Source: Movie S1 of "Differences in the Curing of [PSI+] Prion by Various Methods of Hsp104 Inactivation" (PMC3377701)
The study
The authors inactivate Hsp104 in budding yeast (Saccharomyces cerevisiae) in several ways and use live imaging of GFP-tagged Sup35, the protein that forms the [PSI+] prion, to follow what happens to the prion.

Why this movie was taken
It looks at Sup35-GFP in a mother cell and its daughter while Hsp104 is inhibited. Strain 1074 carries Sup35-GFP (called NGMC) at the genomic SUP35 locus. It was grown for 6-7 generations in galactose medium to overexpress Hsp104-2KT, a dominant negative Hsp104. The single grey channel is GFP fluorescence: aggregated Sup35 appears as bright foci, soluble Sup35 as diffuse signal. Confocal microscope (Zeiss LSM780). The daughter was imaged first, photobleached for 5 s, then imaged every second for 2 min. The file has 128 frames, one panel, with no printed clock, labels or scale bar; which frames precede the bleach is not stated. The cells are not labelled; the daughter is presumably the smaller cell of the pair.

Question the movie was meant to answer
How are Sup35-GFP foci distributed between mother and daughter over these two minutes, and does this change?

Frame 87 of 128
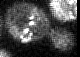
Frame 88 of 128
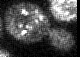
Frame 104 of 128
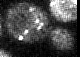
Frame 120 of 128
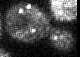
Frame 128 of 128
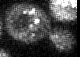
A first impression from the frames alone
Sup35-GFP aggregates appear in the daughter late and close together in time. Seen: after the bleach the daughter shows only diffuse Sup35-GFP for almost 90 s, with no clear focus in frames such as 12, 26, 58, 77 and 88. She then shows a compact focus in frames 91, 95, 98, 106, 109 and 113, and by frames 113 and 124 she has two separate foci. Foci lie at the neck around frames 112-114 and 123-125. Established: Hsp104-2KT should block severing, and large aggregates are often expected to stay in the mother. Inference: some aggregates pass the neck under inhibition. The long silence followed by two arrivals could be chance, or a temporary opening of the route, for example an organelle moving away from the neck. The actual crossing is not resolved, and bleached or partly bleached aggregates entering the plane are not excluded.

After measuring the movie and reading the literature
Prion clumps enter the bleached daughter cell late
In the one mother-daughter pair filmed, the daughter showed no sustained bright prion clump for about 85 seconds after her glow was bleached away, then showed one and later probably a second, most likely arriving from the mother as the authors report, with a delay that chance can explain.

The tests that would settle this cannot be run here: there is one cell pair, one plane, no organelle or neck marker and no control movie. What follows is about that one pair.

The movie shows a budding yeast mother whose prion protein Sup35 glows as bright clumps. The daughter's glow was bleached so that bright clumps seen in her later should be newcomers. The first reader noticed a long blank period, then two clumps close together.

The blank period and the arrival are real. The bleach falls between frames 2 and 3. In frames 4-88, 0 of 85 frames pass a strict spot test in the daughter; in 91-128, 29 of 38 do. A similar-sized piece of the mother passes in 98%. The score is flat before the onset, and the best change point is frame 91. The second clump is less secure: two spots at once in 0 of 21 frames before 112, and in 4 of 17 after at the strict threshold, 2 of 17 at the strictest.

Entry from the mother is the best inference, but it is an inference. A clump that was in the daughter all along would have had to stay out of the plane for 85 frames, though later clumps vanish for at most two frames and move across the daughter within a second. Regrowth should have been gradual. Against the inference, the daughter's clumps are dimmer than the mother's (median 1833 against 2516), and no clump is seen inside the neck before the first arrival, only beside it on the mother's side at 84-85. Clumps in the neck at 113-114 and 123-124 could be newcomers or the daughter's own.

An opening and closing route is not supported. The daughter was not empty at the start: frames 1-2 show spots in her and at the neck. 'Late' therefore means late after the bleach. Two random arrivals would both fall after frame 89 about 10% of the time, and lie within 25 s of each other about 36% of the time. A diffusion estimate based on a published formula gives about one entry in this time for moderate assumed values, but other values make so long a silence unlikely.

The source paper presents this movie as transmission of foci from mother to daughter, typical of more than 20 buds, and finds foci shared about 0.4:0.6. The figures opened contain no time course of it. Passive transfer of prion seeds is also known from genetic counts. What remains is the timing of one or two events in one bud, which is too little to call new.

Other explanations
1. A focus already in the daughter at another depth until frame 89. About 5%. For: single plane; dimmer foci could be partly bleached. Against: once present it is detected in 76-92% of frames, gaps at most 2 frames, and relocates within 1 s, so it would need to have been tethered out of plane and released. No focus shift seen in cell areas. Depth itself not tested.
2. The daughter's own bleached aggregates recover or new ones form. About 6%. For: diffuse Sup35-GFP is available; foci are dimmer than the mother's. Against: flat spot score for 80 s, then a step.
3. A temporary opening of the route, or active transport, giving a burst. About 4%. For: two entries within about 25 s; 0 of 85 neck frames before against 4 of 40 after. Against: not distinguishable from chance, and the later neck foci may be the daughter's own. Untested: nothing marks an organelle.
4. Only one entry, counted twice. About 15% for the second-entry claim. For: only 4 of 17 frames pass the strict two-spot test and 2 of 17 the strictest; a fast focus may be scanned twice. Against: 0 of 21 in the preceding 21 frames; well separated pairs at 113, 116, 125.

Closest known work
Nearest: PMC3377701 (source, opened in passages): same cell, same passage, as its stated conclusion. Left over: only the timing and count in this one bud.
PMC2650407 (opened in passages): propagons go to daughters in proportion to volume by passive transfer, under guanidine; genetic counts, no imaging of entries.
PMC4347614 (opened in passages): narrow-escape model of transfer to the bud; diffusion does not limit prions; theory only.
PMC10342028 (opened in passages): curing by Hsp104 overexpression is not due to asymmetric segregation; a different Hsp104 manipulation.
PMC7555348 (opened in passages): review; coalesced seeds too large for the neck as the commonest cause of asymmetric segregation, the opposite expectation.
PMC5778180 (abstract only): review of retention in the mother.
PMC3003433 and PMC2930275: tried, not available.

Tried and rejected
Spliced or duplicated frames: none. Focus or position jump at frame 89: not seen. Slow build-up before the onset: no trend. Foci missed in the silence: 0-1 of 85 frames at thresholds 40-60. Linking a focus across the neck: not possible at 1 frame per s. Brightness match as proof of origin: failed, daughter foci are dimmer. Two-spot count: survives stricter thresholds only in part. Burst test: too few events.

